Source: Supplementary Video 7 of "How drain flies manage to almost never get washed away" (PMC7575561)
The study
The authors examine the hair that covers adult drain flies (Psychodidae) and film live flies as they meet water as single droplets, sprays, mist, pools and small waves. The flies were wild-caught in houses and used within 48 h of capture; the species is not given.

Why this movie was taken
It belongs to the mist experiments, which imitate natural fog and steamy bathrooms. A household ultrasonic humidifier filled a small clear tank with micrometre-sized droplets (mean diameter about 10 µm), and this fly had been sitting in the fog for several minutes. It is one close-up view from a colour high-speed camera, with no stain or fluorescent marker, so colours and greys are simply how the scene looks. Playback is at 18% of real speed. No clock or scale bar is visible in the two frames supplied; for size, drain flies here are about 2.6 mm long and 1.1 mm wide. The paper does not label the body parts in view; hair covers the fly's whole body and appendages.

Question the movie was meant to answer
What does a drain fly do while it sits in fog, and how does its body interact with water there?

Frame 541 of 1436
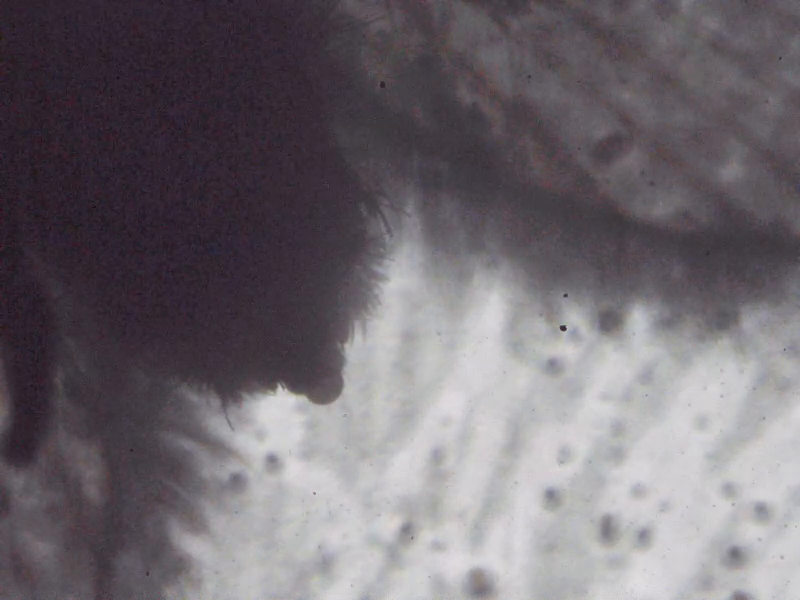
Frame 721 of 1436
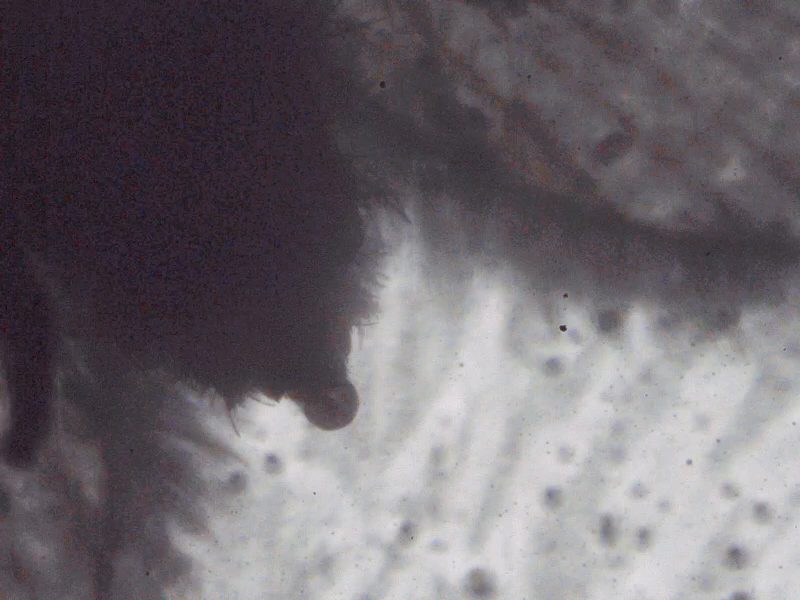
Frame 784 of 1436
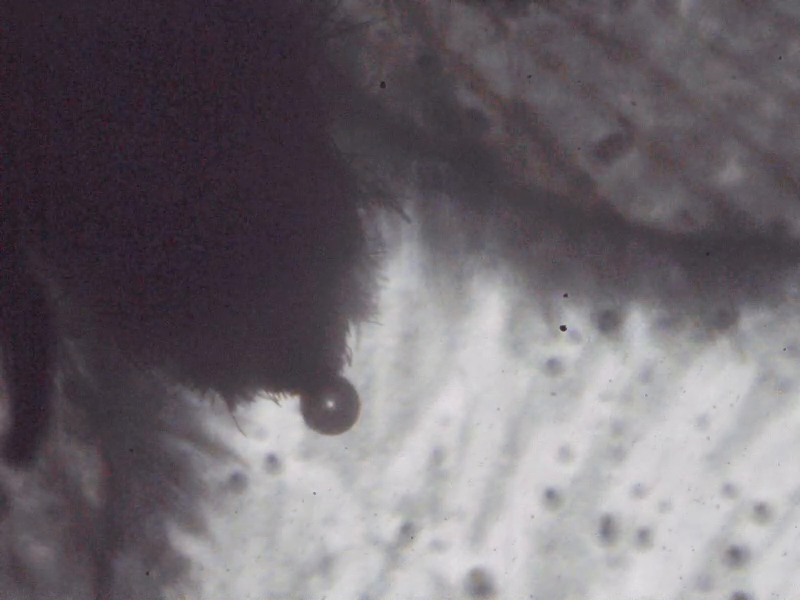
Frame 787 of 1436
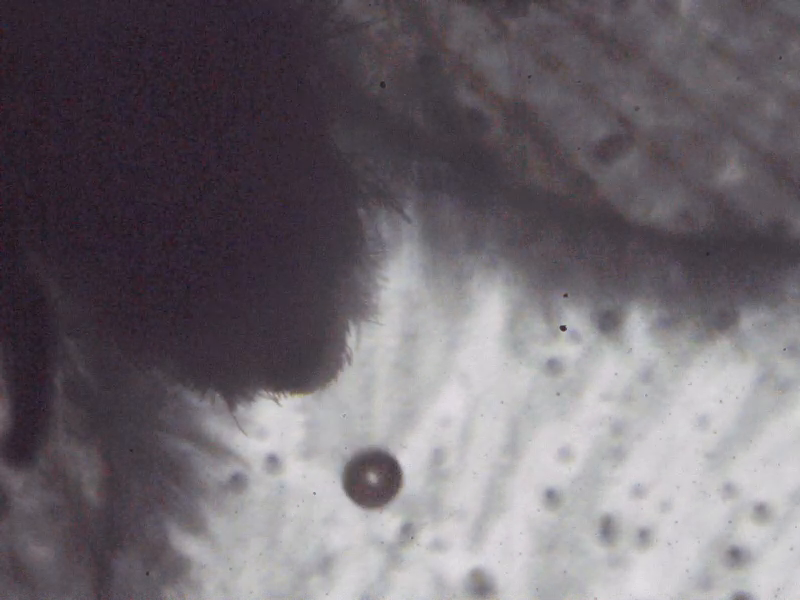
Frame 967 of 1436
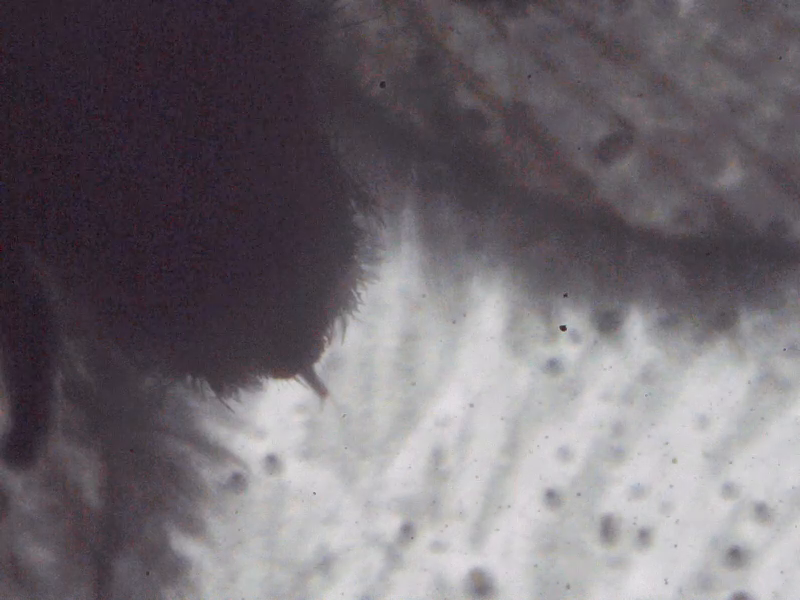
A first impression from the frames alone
The shaft is missing from its expected place just after the drop leaves, which may be an indirect trace of a quick stroke or recoil. Seen: before the drop hid it (frame 492), the shaft tip projected just past the body contour. A short tip projects again in nearly the same place at 820. At 787 the drop has gone, yet the contour is smooth with no tip, although the wall looks almost the same as at 820. If the shaft had simply held still behind the drop, its tip should probably show at 787. Inference: it may have been deflected, pulled in or swung in depth at release and then returned, as an appendage that flicks or is kicked back would do. Established: sharpshooters fling drops with an anal stylus, so such a device exists in insects. The notes say the wall still covers the shaft. A slightly larger wall bulge at 787 is the main alternative.

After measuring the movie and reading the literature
Anal spike slides back out after drop leaves
In the one filmed drop launch, the drain fly's small anal spike is out of sight just after the drop leaves and then slides back out, a retraction and return the authors already describe; whether it moved quickly at the moment of launch cannot be seen.

A drain fly in fog pushes out a thin spike from the end of its abdomen, grows a urine drop there, holds it and launches it. The first reader noticed the spike missing just after launch and suspected a quick stroke or recoil. The test that would decide this cannot be run: the drop hides the spike until 784, release falls within one sampled interval, and there is a single event (1 of 1).

The absence is real. At 787 and 790 the tip's usual place is almost as bright as the background (contrast 4-6 grey levels, against 32-45 before and 55 at 820). From 793 the tip grows outward along one axis, gaining about 10 pixels by 817, then stops. Meanwhile the wall beside it moves by about one pixel; it retreats steadily only later. A larger bulge over a still shaft is therefore unlikely: the contour at 787 lies inside that of 820. The paper's own panels at 1858 and 1860 ms also lack the tip.

Why it was missing is less certain. The tip was already drawing back before the drop hid it, from 14.5 to 10 pixels between 499 and 514, at every threshold tried. No displaced shaft is visible and the body does not jump. Retraction while the drop is held, followed by re-extension, fits best, at about 65%.

Some measurements go the other way. The first nine frames of return are faster than all 105 comparable windows before the drop, and the tip then steps back by 1.25 pixels. The wall wobbles by about one pixel at the same time, and the tip is blurred until about 805. Over 27 frames the return is ordinary, with 12 of 99 earlier windows as fast or faster. A brief recoil therefore stays possible, at about 20%, but it is not shown; neither is what launches the drop.

The authors report the core of this: the fly excretes the drop 'while it retracts the spike', and then 'the spike reemerges'. What I add is timing in one event: most local re-emergence precedes wall retreat, whereas the text ties it to bulge retraction. The nearest mechanism elsewhere is the sharpshooter's stylus, which visibly rotates; nothing of the kind is seen here. Neither of two other movies opened shows the body tip closely, so repetition is untested. Film at several thousand frames per second from two sides would settle it.

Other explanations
1. Fast recoil or stroke at release, followed by return (about 20%). For: fastest return phase just after release, backward step at 799, wall wobble of about 1 px; tip out at 520 and in at 787. Against: no displaced or tilted shaft at 787 or 790; no body shift above 0.15 px; tip still absent at 1860 ms; most of the return takes tens of frames.
2. Swing in depth (about 8%). For: single view; tip grey and blurred at 793-805, red and clearer from 811; lateral position differs by about 4 px before and after. Against: length grows progressively along the axis.
3. Bulge covers a still shaft (about 4%). For: the bulge did cover the tip at 523. Against: wall nearly static while the tip emerges, contour at 787 inside that of 820.
4. Compression artefact (about 3%). For: tip contrast is low and the picture smoothed; part of the blur at 793-805 could be this. Against: independent figure panels agree; movement well above noise.
Separate question, untested: the drop may be launched by surface tension or a pressure pulse. This is compatible with any of 1-3.

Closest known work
PMC7575561 (source, opened): the same event, with spike retraction and re-emergence stated. Left as new: only the timing measured in one event.
PMC9975225 (opened, passages): sharpshooter anal stylus holds a drop, rotates at a peak linear speed of 0.23 m/s and flings it. Same: drop held on an anal appendage. Different: rotation is filmed there; no stroke is seen here.
PMC10942486 (opened, passages): review of fluid ejections; no hit for drain flies in the passages returned; mentions drop pinching in sharpshooter nymphs.
PMC9399930 (opened, passages): sand-fly prediuresis, same family; no spike mechanics in the passages read.

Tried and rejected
Wall retreat uncovering the tip: rejected. Displaced shaft at 787: none found. Whole-body recoil: none above 0.15 px. Drop motion just before release: 1-2 px at 784, but similar jumps at 766-769, so not specific. Compression as the cause: rejected. Withdrawn from my first draft: that the return matches the first protrusion's pace throughout. It does over 27 frames but not in the first 9. Highlight tracking before 754 failed and was not used.

